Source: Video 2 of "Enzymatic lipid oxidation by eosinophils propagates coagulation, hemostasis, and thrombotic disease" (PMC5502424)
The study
The authors test in mice, and with isolated mouse and human cells, whether eosinophils play a part in blood clotting, bleeding control and thrombosis.

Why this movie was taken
It is one of four intravital videos (Videos 1-4) comparing the carotid artery of living, anaesthetised wild-type mice and eosinophil-deficient ΔdblGATA1 mice (BALB/c background) after injury. The file's caption says only "Video 2", so which genotype it shows, and how long after injury it was taken, are unsure. Isolated mouse platelets were labelled with a green fluorescent dye (5-carboxyfluorescein diacetate succinimidyl ester) and injected through a jugular vein catheter; green therefore reports labelled platelets. The opposite carotid artery was exposed and covered for 3 min with filter paper soaked in 10% ferric chloride, then filmed after the paper was removed. Single panel, high-speed wide-field fluorescence, 20x water-immersion objective. About 50 frames; frame interval not stated and no clock printed. Scale bar 200 µm.

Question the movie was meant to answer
How are labelled platelets distributed in the injured artery, and does this change during the recording?

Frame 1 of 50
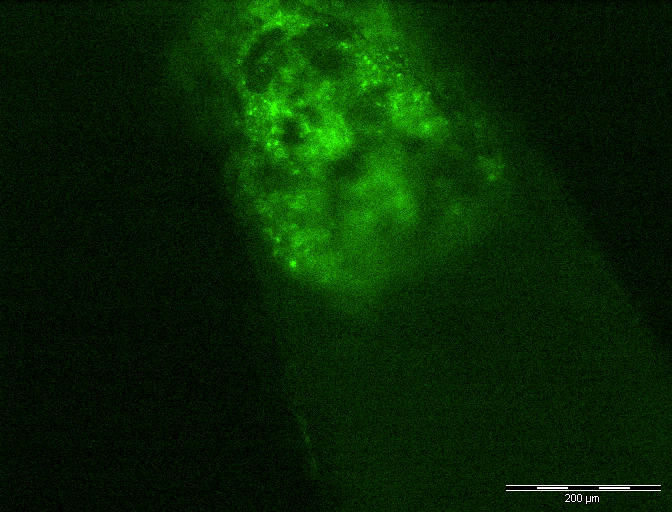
The carotid artery carries fast, high-shear blood, and its intact endothelium normally keeps platelets from sticking. In other work, ferric chloride damages red cells and endothelium, allowing platelets to adhere through von Willebrand factor and exposed collagen. Activated platelets then recruit more platelets through ADP and thromboxane, and bind one another through integrin αIIbβ3 and fibrinogen. Tissue factor drives thrombin formation, which activates more platelets and lays down fibrin. The experiment asks whether eosinophils support this process; this animal's genotype is unknown.

A large thrombus is already established. Labelled platelets form an uneven mass about 300 µm across, filling much of the visible width of one stretch of artery and ending in a rounded margin. Beyond it the artery carries only a faint, even signal, probably from circulating labelled platelets or out-of-focus light, apart from a thin streak along one wall that may be a few adherent platelets. Bright points within the mass are probably single labelled platelets or small clusters; the hazier patches probably lie deeper, out of focus. The dark pockets need not be empty: unlabelled host platelets, trapped red cells and fibrin would all be invisible. One frame cannot show whether blood still passes, which way it flows, or whether the thrombus is growing or stable.

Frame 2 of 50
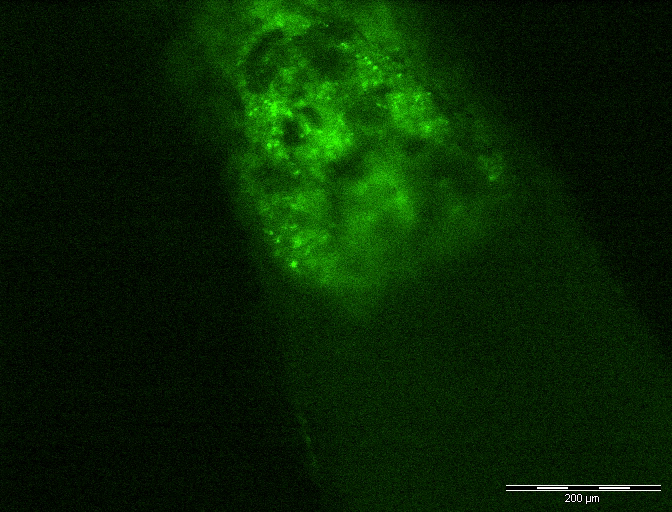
The thrombus holds together over this interval, with no clear gain or loss of labelled platelets. The brightest platelet or small cluster near its rounded end stays in place, as do the larger patches and dark pockets, so these platelets are held firmly enough to withstand whatever flow remains. Bonds through αIIbβ3 and fibrinogen, perhaps reinforced by fibrin, would explain this, but neither is labelled.

Several points along the wall-side edge look crisper and the hazy end of the mass changes slightly in outline. A small focus shift as the artery pulses or the animal breathes explains this better than new platelets arriving, because neighbouring structures keep their arrangement.

The thin streak along the wall beyond the thrombus also persists, which favours something fixed there, possibly adherent platelets, over cells passing in the blood. The rest of that stretch stays faint and even, which still does not show whether blood is flowing.

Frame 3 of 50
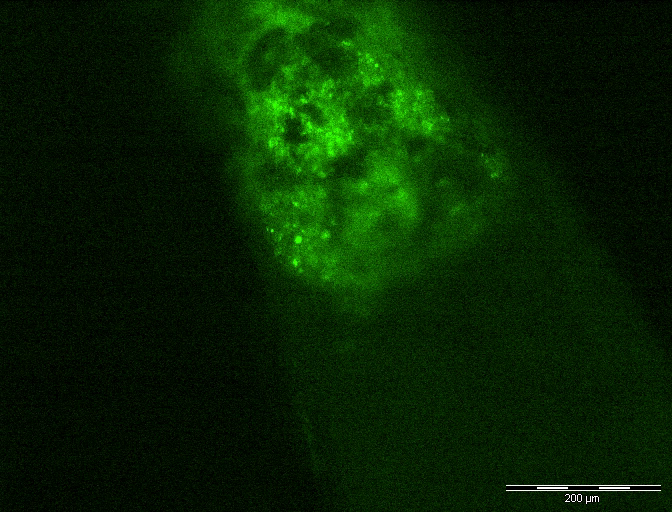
The thrombus stays anchored as a whole, but its surface near the rounded end may be gaining platelets. Close to the wall-side edge, a compact spot about 8 µm across now outshines the previously brightest point, which stays almost in place just beside it, and a second, weaker spot has sharpened nearby. The larger spot is too wide for a single sharply focused mouse platelet (typically 1–2 µm), so it may be a small cluster that has just stuck, or one bright platelet slightly out of focus.

Both spots lie where hazier patches of labelled platelets were already present. Resident clusters moving into focus are therefore at least as likely as new arrivals, especially since points along the upper wall-side edge have blurred meanwhile. Later frames showing the spots persist would support attachment but could not by themselves exclude a lasting focus shift.

The dark pockets and rounded margin keep their positions, with no sign of a fragment breaking away. Any recruitment here is local and has not visibly extended the thrombus along the artery.

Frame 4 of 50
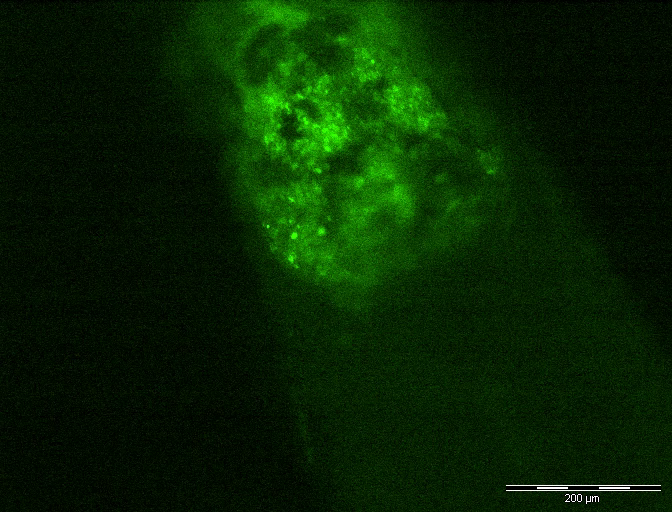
The thrombus moves as one piece with the artery, showing that its platelets are bound firmly to each other and, probably, to the injured wall. The bright spots near the rounded end, the upper platelet patches and the points on the opposite wall all shift by about 7–8 µm in nearly the same direction, keeping their spacing. Pulsation or breathing would carry vessel and clot together like this. Flow pushing a loose clot would instead make it slide past the wall, and a contracting clot would draw its spots closer together.

The 8 µm spot and its weaker neighbour both persist, so neither is a platelet cluster simply passing in the blood. This fits attachment, but a lasting focus change is still possible, as the points on the opposite wall have softened slightly.

Two very faint, elongated patches of label were absent a frame earlier, one beside the clot's margin and one further along the lumen. They may be blurred labelled platelets moving in the blood, but they barely exceed the noise. The rounded margin does not advance relative to the spots behind it, and no gap opens in the clot.

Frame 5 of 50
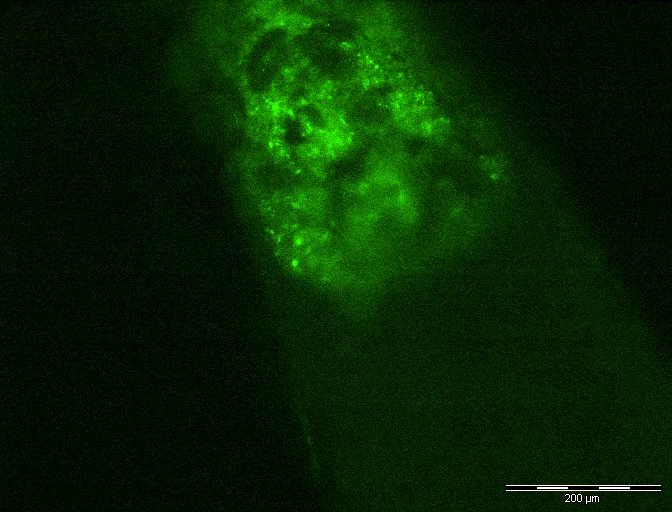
The thrombus again moves with the artery as one body, its platelets still firmly bound together. The dark pockets, the large platelet patches and the points on the opposite wall all shift roughly 8–10 µm the same way and keep their spacing, as pulsation or breathing would produce. Little sign of sliding, compaction or breakup appears.

The 8 µm spot near the rounded end has softened and its weaker neighbour has almost faded, while a cluster closer to the margin has become compact and bright, and points along the upper edge have sharpened. Labelled clusters sharpening and blurring in different places at once, within an unchanged arrangement, fits a tilting or shifting focal plane better than detachment and new adhesion. This weakens frame 3's suggestion that the surface was gaining platelets: those spots were probably resident clusters passing through focus.

The rounded margin has not clearly advanced, and the artery beyond it stays faint, so any real platelet turnover is too small to detect here.

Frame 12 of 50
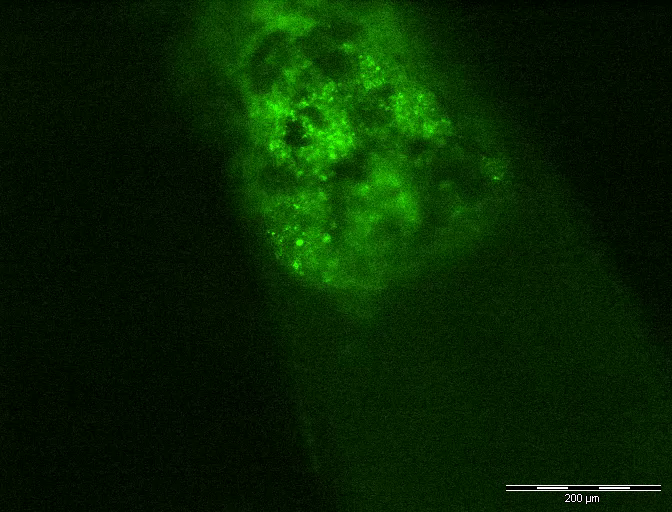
The thrombus neither grows nor breaks up measurably over this interval, and its platelets stay bound through repeated mechanical loading. The 8 µm spot near the rounded end, softened in frame 5, and its weaker neighbour, then almost lost, are bright again at the same places relative to the other clusters. They dim and sharpen repeatedly as the artery moves, so they are resident clusters carried through focus. This settles frame 3's question: their brightening was not evidence of recruitment.

A labelled body about 30–45 µm long did appear beside the rounded margin, on the opposite-wall side, in frame 6. It was absent in frames 5 and 7. Nothing reappears there when the artery returns to a similar position, so it was probably a platelet aggregate moving in the blood and not a fixed part of the clot passing through focus. It may have come from this thrombus, from upstream or from the circulation, and its long axis lies roughly along the clot's edge. The clot shows no matching gap. Some blood is therefore probably moving beside the clot, though one sighting cannot separate flow past it from sloshing or an eddy.

The platelet patches, dark pockets and margin keep their spacing to within about 1 µm, so the clot shows no clear retraction. A network joined through αIIbβ3 and fibrinogen, probably strengthened by fibrin, could tolerate this cycling. The wall streak is fainter but comes and goes with the motion, so it gives no evidence of platelet loss.

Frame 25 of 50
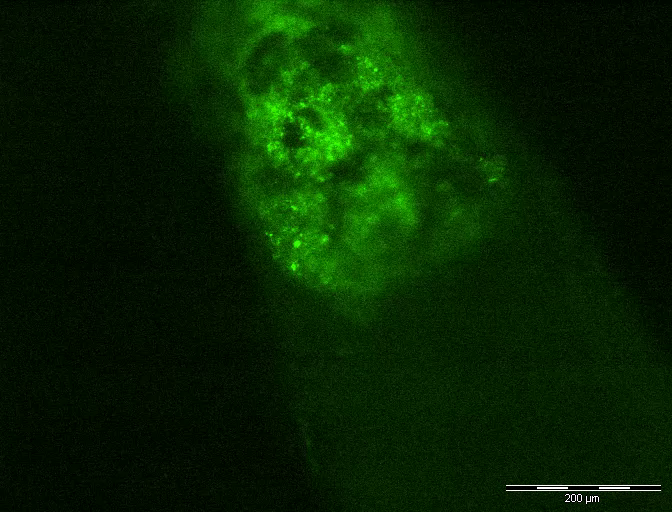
The thrombus is stable: over several more cycles of movement it has neither gained a visible layer of labelled platelets nor lost one. The 8 µm spot and its neighbours, the patches around the dark pockets and the rounded margin keep the same arrangement, so there is still no sign of retraction or lengthening. Any slow build-up of fibrin or unlabelled platelets would not show.

The blood beyond the clot is probably moving. A labelled body appeared toward the opposite wall, well beyond the clot, in frame 23 and was gone a frame later. It has a compact head about 20–27 µm across and a fainter tail, together about 70 µm long and lined up with that wall. Its brief presence fits a small platelet aggregate carried along in the blood, perhaps blurred by speed or defocus, better than an attached one. After the body beside the margin in frame 6, this is the second clear sighting of mobile labelled material.

The source and direction of either body are unknown, and the thrombus has no matching gap. Two isolated sightings still cannot separate flow past the clot from blood sloshing beside a blocked segment.

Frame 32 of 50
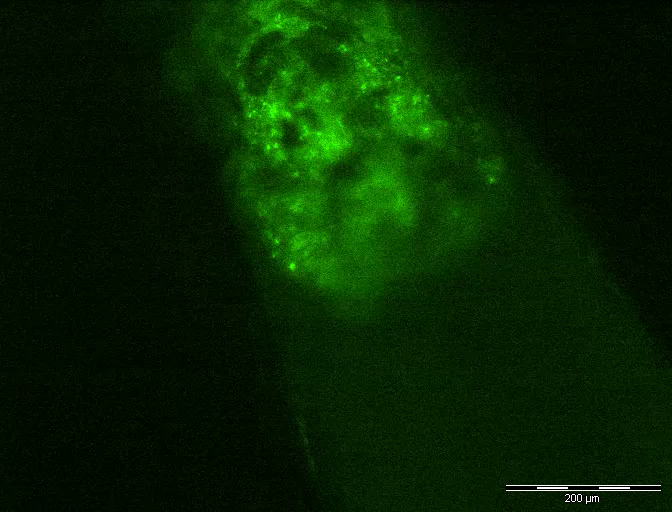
The thrombus stays stable, with no net gain or loss of labelled platelets. The 8 µm spot has nearly faded while its neighbour nearer the margin stays bright, but the same pairing occurred in frame 28 and the spot was bright again in frames 29–31. It is therefore still attached and only out of focus. At matching points of the cycle the platelet patches, dark pockets and rounded margin return to the same arrangement, so the clot shows no lasting stretch, slippage or retraction. Crosslinking by fibrinogen or fibrin would explain this, though neither is labelled.

The wall streak is clear again, which supports frame 12's view that its fading was not platelet loss. It still has not visibly grown into a second clot.

No labelled body like that in frame 23 passes in frames 28–32. Shedding is therefore not frequent enough to catch here, and whether blood gets past the clot remains open.

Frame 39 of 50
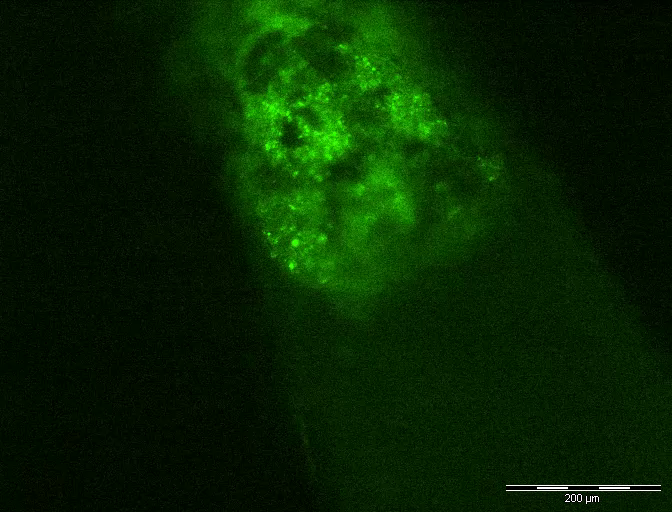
The thrombus is still in the same state, with no detectable gain or loss of labelled platelets. Frames 34 and 39 catch the artery at nearly the same point in its movement. In both, the 8 µm spot, its neighbours near the rounded end and the patches around the dark pockets look almost the same. In frame 35 the whole clot lies about 7 µm away, yet its arrangement is unchanged. The spot faded in frames 36–37 and returned in 38, so it remains attached. The faint tip projecting beyond the rounded margin has neither lengthened nor broken off.

The platelets in the middle of the clot stay hazy even when those near its edges sharpen into points. They probably lie deeper, so labelled platelets appear to be spread through the clot's depth and not only over its near surface. Scattering by overlying cells could also blur them.

The wall streak persists faintly, and no labelled body passes in frames 35–39. Flow past the clot remains unresolved, and because the frame interval is unknown, this stability may cover only a short time.

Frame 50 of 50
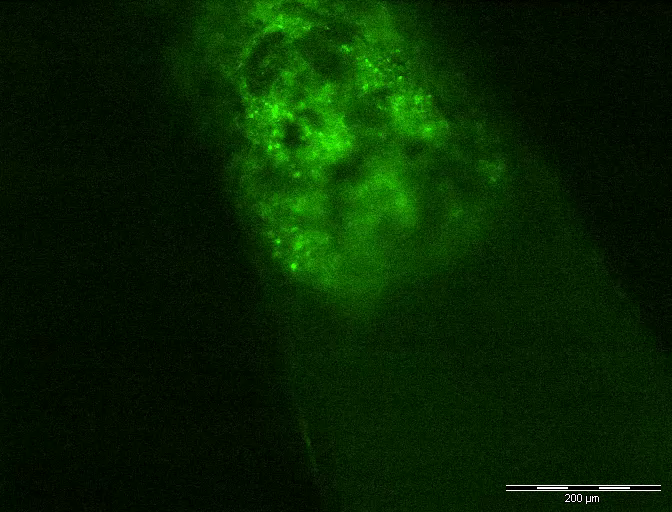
The thrombus ends the recording as it began: a patchy, firmly anchored mass with no measurable gain or loss of labelled platelets. The 8 µm spot is bright in frames 47–49 and fades in 50, just as it had in 46. When it fades, points along the upper edge and the wall streak are clear, so different parts of the artery are passing through focus as it tilts or lifts. The patches, dark pockets and rounded margin keep their spacing to within about 1 µm, and the label in the clot changes by less than about 1% from frame 2 on.

A faint labelled streak, about 60–70 µm long, lies between the clot's end and the opposite wall in frame 46 only, pointing along the vessel. It is much weaker than the bodies of frames 6 and 23 but equally brief, so it may be another small cluster or group of platelets moving in the blood.

The motion repeats about every 4.5 frames. If each cycle is one breath, the movie covers only about eleven breaths, probably seconds, unless sparse sampling hides a faster rhythm. Such a short stable period cannot rule out slow growth, fibrin build-up or retraction. Nor does it show whether the artery is blocked or, without the genotype and comparison animals, whether eosinophils helped form the clot.

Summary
In a healthy carotid artery, intact endothelium keeps platelets from sticking. In other work, ferric chloride injury strips endothelium, partly through red-cell haemolysis [PMC4116643], and allows platelets to adhere through von Willebrand factor and collagen, recruit others through ADP, thromboxane and thrombin, and bind together through αIIbβ3, fibrinogen and fibrin. Only labelled platelets are visible here.

The thrombus is already established in frame 1, so its formation was not filmed. Labelled platelets form a patchy mass about 300 µm across that continues out of view at one end and has a rounded margin at the other. From frame 1 to 50 its patches, dark pockets and margin keep their spacing to within about 1 µm. The mass swings by roughly 9–14 µm and returns about every 4.5 frames, probably with breathing or the pulse. The apparent new spots of frame 3 were resident clusters passing through focus. Labelled bodies that were not part of the clot appeared for one frame each: beside the margin in frame 6, further along the lumen in 23 and, much fainter, in 46. The frame interval is unknown, so times can be given only as frame numbers.

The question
The movie answers this partly. Labelled platelets are concentrated in one large, uneven thrombus filling much of the artery's visible width, with faint, even signal and a thin wall streak beyond it (frame 1). This distribution does not measurably change: frames 1, 32 and 50, which lie within about 4 µm of one another in the movement, match closely, as do frames 3 and 12. Label in the clot changes by less than about 1% from frame 2 on, and the repeating shift leaves no lasting stretch. The exceptions are the brief bodies in frames 6, 23 and 46, which neither visibly join the clot nor leave a gap in it.

Because the interval is unknown, this stability may cover only seconds. Unlabelled host platelets and fibrin are invisible, and neither occlusion nor any role for eosinophils can be judged without flow measurements, the genotype and comparison animals.

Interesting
1. Labelled platelets surround rounded dark pockets, roughly 30–80 µm across, that persist throughout (frames 1–50). These could be trapped red cells, fibrin, unlabelled platelets formed at another time, or channels. The pattern is clear, its content unknown. Labelling red cells, fibrin and all platelets (anti-GPIb) with confocal imaging would show which.

2. Mobile labelled bodies are rare here: about 30–45 µm long in frame 6, about 70 µm in 23, and a faint 60–70 µm streak in 46. In Videos 3 and 4 of the same study, whose thrombi leave more of the lumen clear, labelled material often smears into thin streaks over 100 µm long within one frame, as fast flow would produce. Blood beside this clot may therefore move more slowly or carry fewer labelled platelets, but exposure, focus and dose could also differ. Confidence is high that something labelled moved in frames 6 and 23, low on its source and direction. Faster imaging with Doppler or fluorescent beads would test flow.

3. A thin streak lies along the wall well beyond the rounded margin, clear in frames 1, 32 and 50 and faint in 12. It moves with the clot and artery throughout, so it is fixed. It may be platelets on injured endothelium that have not built a second clot, or a wall fold or autofluorescence. Confidence is high that it is fixed, low on its identity. Imaging before platelet injection, then staining for platelets and endothelium, would separate these.

